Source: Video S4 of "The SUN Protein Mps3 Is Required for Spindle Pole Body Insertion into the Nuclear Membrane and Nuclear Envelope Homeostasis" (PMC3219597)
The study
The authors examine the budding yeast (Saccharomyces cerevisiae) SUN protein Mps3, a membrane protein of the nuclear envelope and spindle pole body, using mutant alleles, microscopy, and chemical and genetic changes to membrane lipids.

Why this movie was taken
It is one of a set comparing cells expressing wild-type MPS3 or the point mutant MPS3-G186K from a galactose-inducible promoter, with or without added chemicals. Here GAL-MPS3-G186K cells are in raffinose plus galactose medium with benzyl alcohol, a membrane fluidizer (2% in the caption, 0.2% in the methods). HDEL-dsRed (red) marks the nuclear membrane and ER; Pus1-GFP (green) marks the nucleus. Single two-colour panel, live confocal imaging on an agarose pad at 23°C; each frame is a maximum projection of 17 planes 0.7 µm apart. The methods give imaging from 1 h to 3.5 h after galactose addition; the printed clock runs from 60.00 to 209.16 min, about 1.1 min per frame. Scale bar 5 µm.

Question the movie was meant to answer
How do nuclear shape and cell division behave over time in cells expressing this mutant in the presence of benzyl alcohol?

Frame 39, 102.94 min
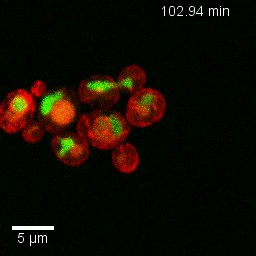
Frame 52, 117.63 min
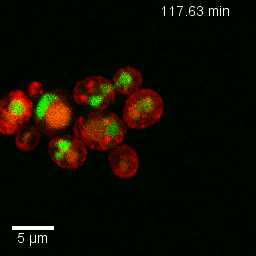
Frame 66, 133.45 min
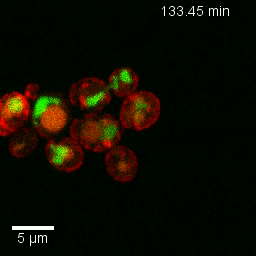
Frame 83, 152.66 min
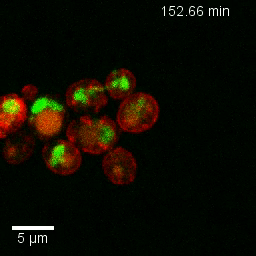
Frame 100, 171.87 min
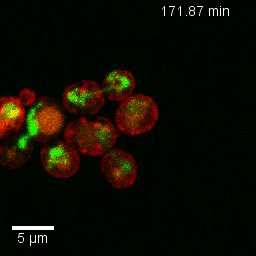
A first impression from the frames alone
Nuclear distribution seems to occur in two phases, with late re-extension long after Pus1 enters the bud. Seen: Pus1 enters the upper right bud by 97 min and the two halves first move apart, but from about 113 to 190 min the mother's mass swings, recentres and changes side while still bridged. By about 196 to 209 min compact bright masses lie at the far sides of mother and bud with a dim, fairly straight strand between them. The left neighbour's mother mass, dim and spread over its vacuole-like body at 196 min, is compact at the side away from the neck by 200 min. Established: normal anaphase is completed by one sustained elongation and then spindle disassembly. Inference: early entry may be nuclear migration or incomplete anaphase, with chromosome separation only later; alternatively a spindle collapses and re-extends, or astral microtubules keep pulling disconnected poles. Because Pus1 reports nucleoplasm, equal Pus1 does not show equal DNA.

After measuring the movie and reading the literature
One yeast nucleus separates in uneven steps
In one of three dividing yeast cells in this film, the two halves of the nucleus stayed joined by a thin strand, stopped moving apart for about 25 minutes and then moved further apart, but the other divisions do not show that this is a regular two-stage process.

The decisive test, imaging DNA, spindle and poles with the nucleoplasm marker, cannot be run on these films, and the test of a general two-phase process came out against it. A clear stall followed by further separation is present in 1 of 3 divisions in S4.

In that upper pair, the Pus1 masses move from 3.1 to about 4.6 um apart between 96 and 115 min, stay near 4.7 um until 137 min and reach 6.2 um by about 172-184 min, with a small retreat near 152 min. The gain after 196 min is only 0.2 um, so the late re-extension described by the first reader is mostly a change of shape. The swing of the mother mass at 113-116 min is real. The bud's share of green is 0.47-0.49 by about 130-142 min and near 0.5 afterwards, largely independent of background cut-off. Thus later distance grows with little net movement of nucleoplasm. Pus1 says nothing about DNA.

Several measurements limit this. A two-step curve wins only if frames are treated as independent; allowing for autocorrelation it ties with one step. The left neighbour has no long stall. A third division, missed by the first reader, goes from 2.7 to 6.0 um in about 17 min, although it is dim. In S2, the mutant without drug, the one testable division slows and then extends, but a one-step curve fits it better. In S1, with wild-type MPS3, none of four divisions stalls and then extends while visibly bridged, but the mid pair moves apart again from about 4 to 6.6 um at constant share after its bridge is gone, and another has a slow hourglass phase. Late separation is therefore not specific to the mutant, the bridge or benzyl alcohol.

The favoured account, inferred, is incomplete nuclear division with a lasting bridge and irregular later movement of the joined halves. A paused or broken and re-extended spindle is possible; ordinary drift and cell growth may explain much of the late gain.

The source already reports a lasting Pus1 strand and lobes for S2 and three divisions for S4, and Figures 2, 3 and 5 show spindle, SPB and envelope defects. It gives no timing of separation in what I read. The nearest other paper opened describes bridged, moving masses after DNA breaks. What remains new is the timing in one cell pair, which is of modest interest.

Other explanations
(1) Anaphase spindle pauses, or breaks at 113 min and re-extends (25%). For: straight bar to 112 min, kink, plateau, renewed separation; the paper shows mixed spindle and SPB defects (Figures 2 and 5). Against: no real shortening at the kink; no net transfer of nucleoplasm later. Untested: no spindle marker.
(2) Ordinary anaphase ended by about 113-130 min, then interphase nuclear drift and cell growth (20%). For: S1 mid pair late rise from about 4 to 6.6 um; nuclei lobe elsewhere. Against: lasting bridge in the S4 pair. It overlaps the favoured account.
(3) Rotation or depth (5%). For: depth lost in the projection; may add to the swings. Against: needs 4.4 um.
(4) Benzyl alcohol effect: untested; there is no benzyl-alcohol movie of wild-type MPS3, and S2 only hints that the drug is not needed.
(5) Light damage: not excluded.

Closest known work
Nearest opened: PMC3219597 (source): same movies; lasting bridge and lobes already reported in S2. Left as new: timing in one S4 pair (plateau, then further separation with near-constant bud share).
PMC6598993 (opened in passages): DNA breaks in telophase-blocked yeast make separated masses approach (about 8 to under 6 um) with bulgy bridges and star-like spindles. Same: mobile, bridged late-mitotic masses. Differs: approach, different trigger, DNA and spindle labelled.
PMC10298490 (review, opened in passages): excess nuclear envelope gives bilobes, toroids and projections by vacuoles in arrests. Same: nuclear shapes. Differs: mainly pre-anaphase.
PMC4813296 and PMC9018073 (search results only): fission yeast transient chromosome separation, and spindle collapse.
Mid-anaphase spindle pauses with dicentric chromosomes: recalled only; a check did not find such a paper.

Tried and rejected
Global registration overshot; replaced by cell outlines. Path length along the nucleus did not remove the plateau; its values are slightly below the straight distance because path ends are smoothed, so only trends are used. Stage or cell jump at frame 49 rejected. Late re-extension at 196-209 min rejected as a size change. Two-step model: not robust to autocorrelation in S4 and not preferred in S2, where the fitted one-step curve is itself degenerate. My first draft's claims that S2 repeats the pattern and that late separation differs from the control are withdrawn: S1 mid pair contradicts the second. Not possible here: depth measurement and imaging of Tub1, Spc42 or histone.

